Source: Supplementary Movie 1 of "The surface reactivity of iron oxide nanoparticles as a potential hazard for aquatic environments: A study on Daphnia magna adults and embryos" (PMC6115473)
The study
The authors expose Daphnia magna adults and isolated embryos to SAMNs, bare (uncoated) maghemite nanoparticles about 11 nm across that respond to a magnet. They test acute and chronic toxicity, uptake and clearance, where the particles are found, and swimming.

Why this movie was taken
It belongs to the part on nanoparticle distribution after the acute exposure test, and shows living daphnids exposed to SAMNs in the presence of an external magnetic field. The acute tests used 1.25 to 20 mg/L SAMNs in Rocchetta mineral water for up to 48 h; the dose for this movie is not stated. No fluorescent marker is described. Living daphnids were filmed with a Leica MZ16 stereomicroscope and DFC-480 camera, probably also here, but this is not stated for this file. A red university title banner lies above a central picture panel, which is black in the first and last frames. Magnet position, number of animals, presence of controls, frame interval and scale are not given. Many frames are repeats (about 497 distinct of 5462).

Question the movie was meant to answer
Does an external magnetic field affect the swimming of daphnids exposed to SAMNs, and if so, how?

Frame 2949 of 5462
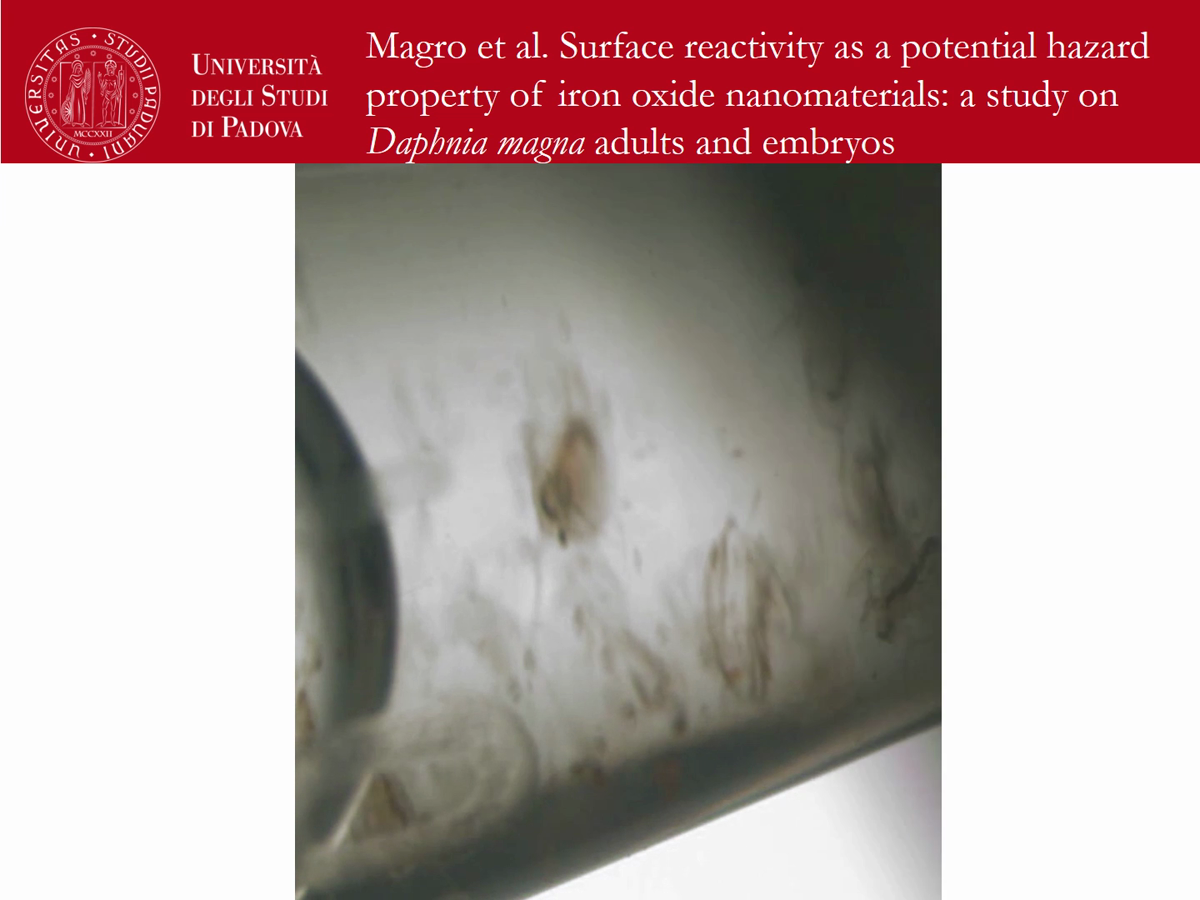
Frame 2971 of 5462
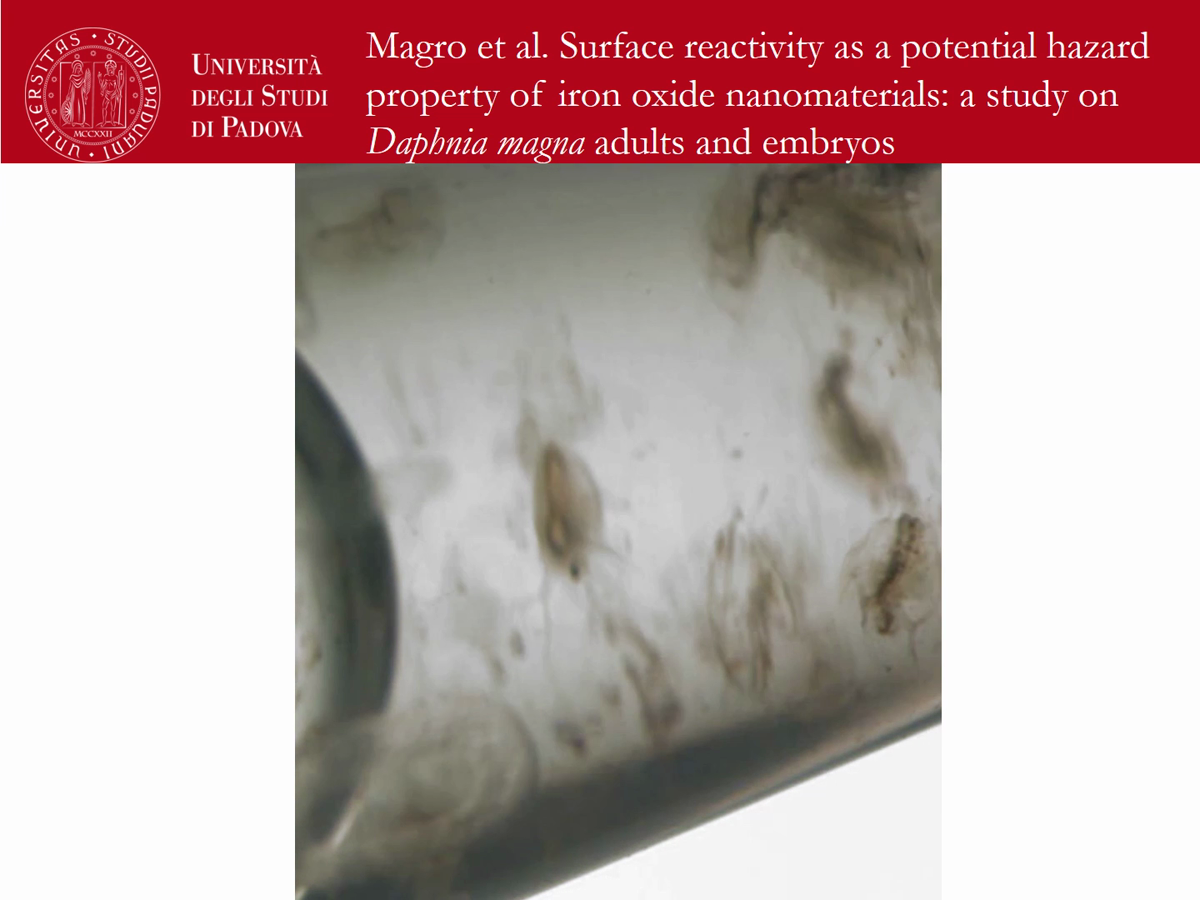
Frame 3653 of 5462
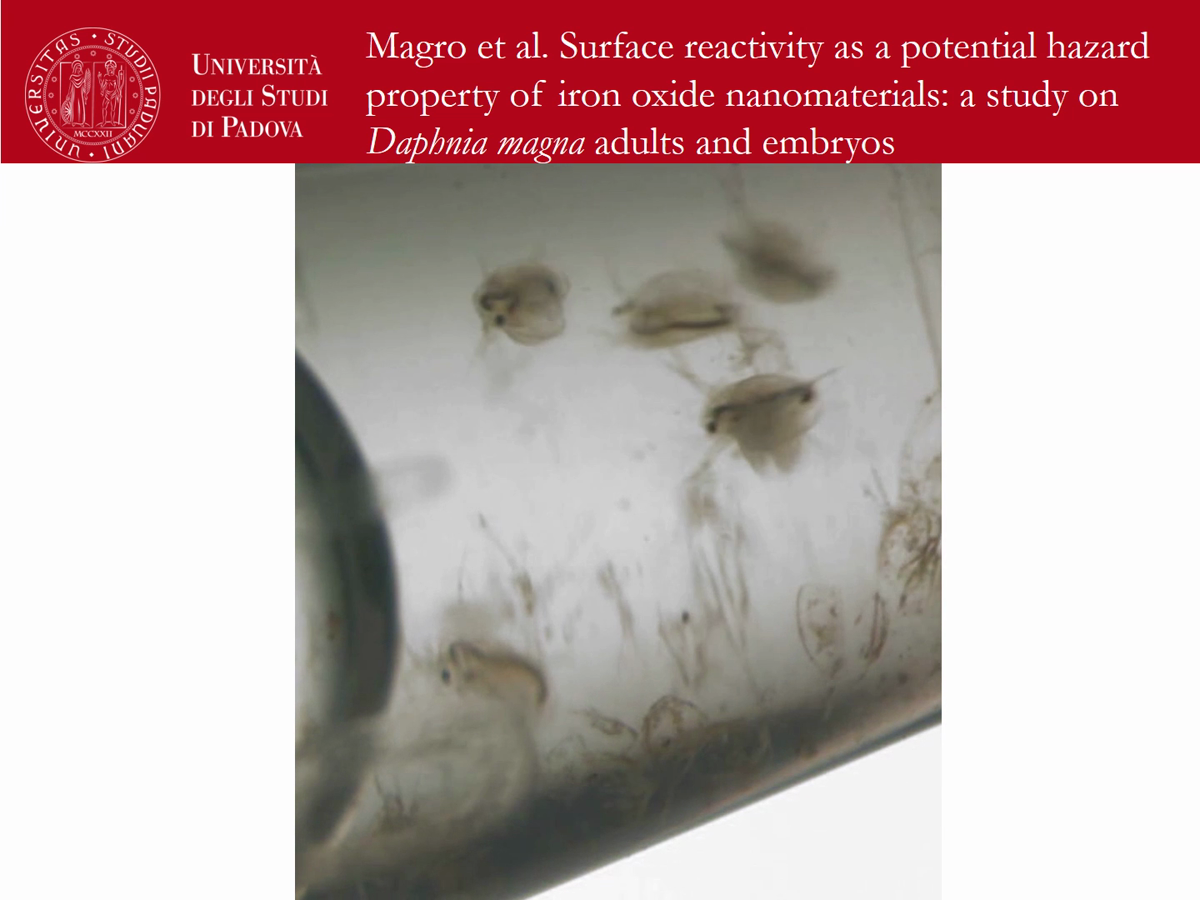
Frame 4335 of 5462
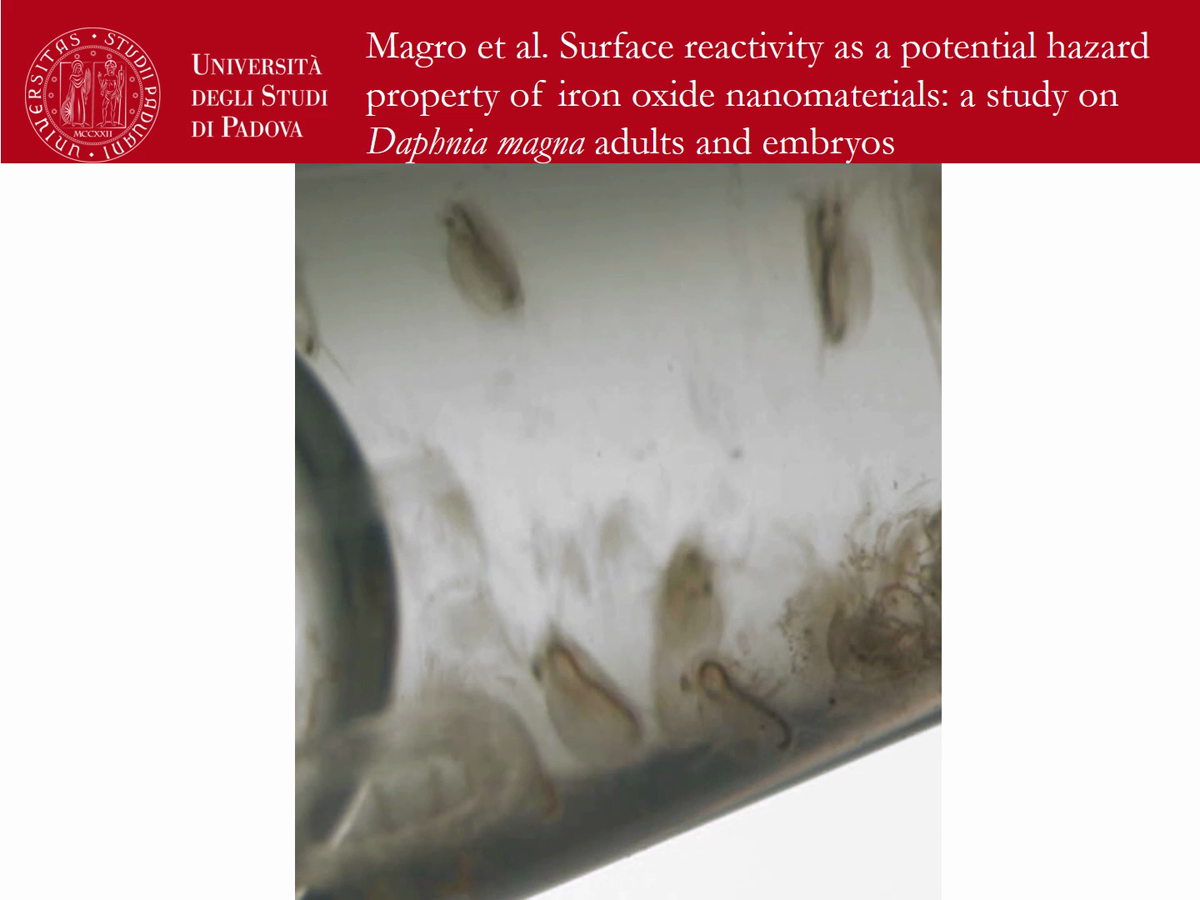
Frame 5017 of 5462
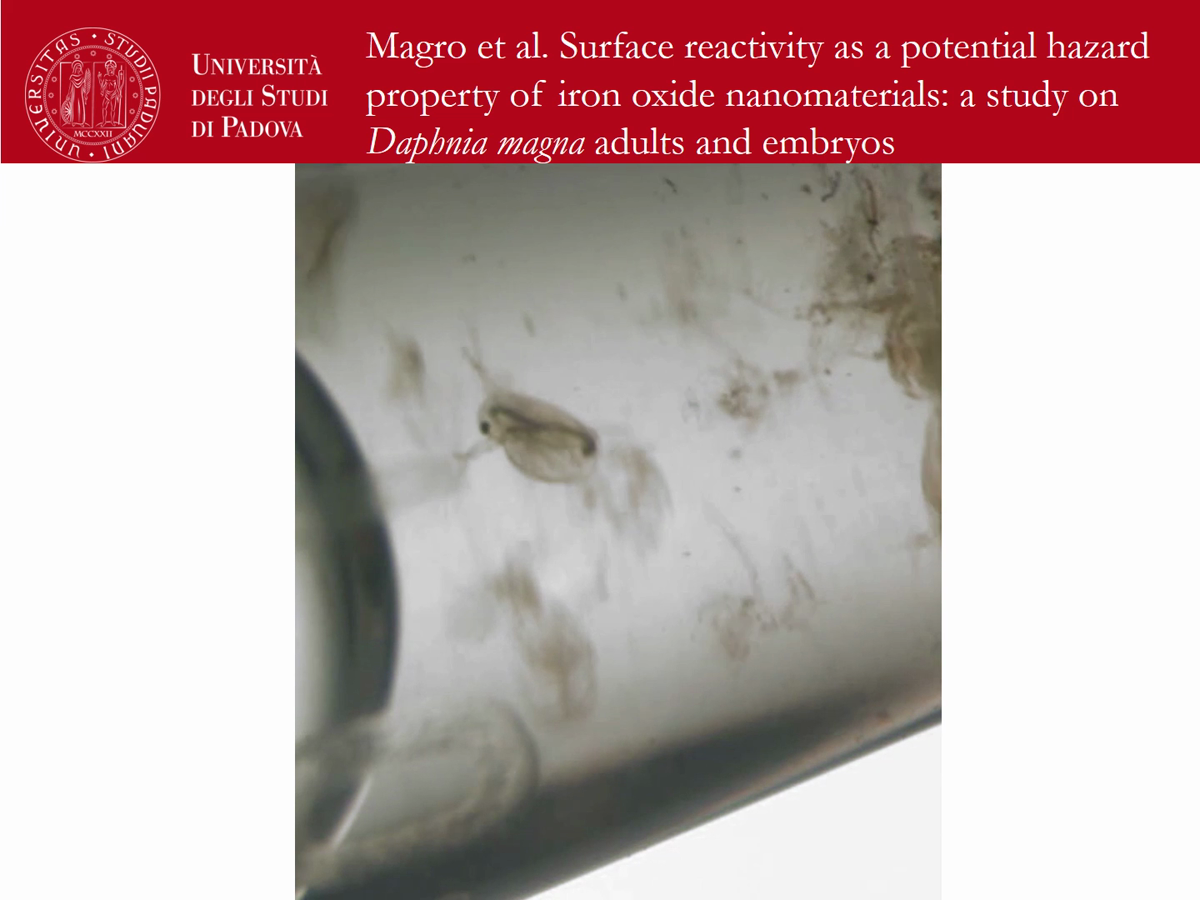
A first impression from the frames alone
Probable cast cuticle is moved more completely than the living animals. The brown material forms a low bed (2495-2651), leaves most of the lower wall (2949), forms a low bed again (3586), hangs at the upper side (3898), sits low (4335-4521), hangs high (4833-5017) and is low again (5145), while daphnids in the same frames occupy many heights. Dense passive material should stay down, so repeated rises suggest it carries maghemite. If these are moults, ecdysis could remove part of the surface-bound load and also create a magnetic waste stream. That they are moults rather than carcasses or fibres is inferred from shape.

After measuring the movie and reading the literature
Water-flea debris probably follows a magnet
In one tube of water fleas exposed to magnetic rust particles, a mixture of empty shell-like pieces, whole bodies and specks hangs in mid-water, drops to the wall and rises again, most likely because an off-screen magnet pulls on it, while most free-swimming animals stay spread out.

What could not be tested comes first. The movie has no magnet-free or unexposed clip, no iron assay and no isolated moults, and a likely magnet is visible in only 1 of 4 raised periods. Cause and identity are therefore inferred, in one tube.

The motion itself is seen. With the tube fixed to 0.2 px, still material averages 250 px above the wall at 1651-1871, 82 at 1951-2791, 281 at 2981-3191, 55 at 3481-3571, 284 at 3761-4061, 68 at 4251-4581, 394 at 4811-4931 and 81 at 5101-5171. Raised still area cleared almost wholly after 3 of 3 holds tested. Swimmers average 228-407 px and do not follow it (37 blocks, p>0.25).

The strongest event is before the reader's window. Debris hangs motionless at 1651-1881, sinks between 1891 and 1921 and stays low to about 2790. Flow would not hold many pieces still and release them together, so magnetic pull is about 0.85 likely.

Several results cut the other way. The wall refilled after only 2 of 3 holds. Debris began leaving the wall near 2800, before the dark block entered at about 2951. Fragment alignment, which a field might cause, was raised in 2 of 4 raised periods and outlasted the release. One rest period also cleared fully, from a small area.

"More completely than the living animals" holds for free swimmers only. In the first hold, 3 of 3 clear gut-bearing bodies sank with the debris; whether they were alive cannot be told. At 3541 and 5111-5141 animals crowd to the wall too.

The debris is mixed. A few pieces are shell-shaped without gut: one was followed moving right and up along the wall at 4641-4701, one was seen high at 3951, one stood just off the wall and one lay in the bed. They may be moults or emptied carcasses, and may be dragged by what they are tangled with.

The paper credits the gut load for the magnetic effect. It shows aggregates on carapace and spine (Fig 2), but SEM-EDX found none left on the surface (Fig 3). It does not mention shed cuticle.

A Daphnia moult with adhering maghemite is already described (PMC11174764), and moulting is known to remove a TiO2 coating (PMC3103543). What is left is magnetic movement of such debris, a modest extension. A fixed magnet beside rinsed moults from exposed and unexposed animals would decide it.

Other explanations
1. Flow or stirring by animals as main cause: about 0.1. For: debris drifts among swimmers at 4681-4801 and the shell at 4641-4701 slides along the wall; debris moved before the block appeared. Against: flow does not hold many pieces motionless for over 200 frames and release them together, and the bed lay low for over 800 frames with swimmers present.

2. Camera shift, splice or tube rotation: about 0.03. Against: drift at most 0.2 px; the first fall is followed in successive kept frames; no large frame-to-frame change in the close view other than the dark block and the fade-out.

3. Dead or immobilised animals as main material: about 0.3. For: 3 of 3 clear gut-bearing bodies in the first hold sank with the debris. Against: a few outlines are empty.

4. Particle floc, food residue or fibres as main material: about 0.25. For: many specks and threads; Spirulina was fed before acute tests. Against: shell-shaped pieces.

5. Empty shells carried passively because tangled with magnetic material: not separable here.

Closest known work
Nearest: PMC11174764 (opened by keyword passages). Its Fig 8d legend describes a D. magna moult (only exoskeleton) showing affinity for coated maghemite at 400 mg/L. Same: maghemite on shed Daphnia cuticle. Differs: coated particles, higher dose; passages read describe no magnet moving the moult. What is left as new is only magnetic movement of such debris, and that is inferred here.

PMC3103543 (opened by passages): TiO2 coating of D. magna disappears with the first moult and returns within about 1 h. Same: moulting removes surface particles. Differs: not magnetic.

PMC3344683 (opened by passages): silver aggregates on body surface and appendages; no passage on moults with particles.

PMC9182540 and PMC11085091 (opened by passages): magnetic nanocomposites with Daphnia; moults mentioned only as removed in culture.

PMC4131140 (keyword search only): no match.

PMC7699634 (abstract only): krill moults in carbon flux.

Searches 16, 17, 24, 25, 26, 33 and 34 found no report of a magnet moving Daphnia moults.

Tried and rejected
- Camera drift, repeated frames, splices: rejected as cause.
- Correlation of swimmer and debris height: none over 37 blocks. Not proof that animals are unaffected, since some crowd to the wall with the debris.
- Fragment alignment as a field signature: dropped as evidence; high in 2 of 4 raised periods only and still high just after release.
- Counting separate pieces: failed, because pieces merge (5, 10 and 15 components), so area is reported. One rest period also cleared fully from a small area.
- Wall refilling after every hold: failed in 1 of 3.
- Block as trigger of the second rise: not supported, debris began to leave the wall earlier.
- Whole-darkness centroid at release: uninformative, swimmers dominate.

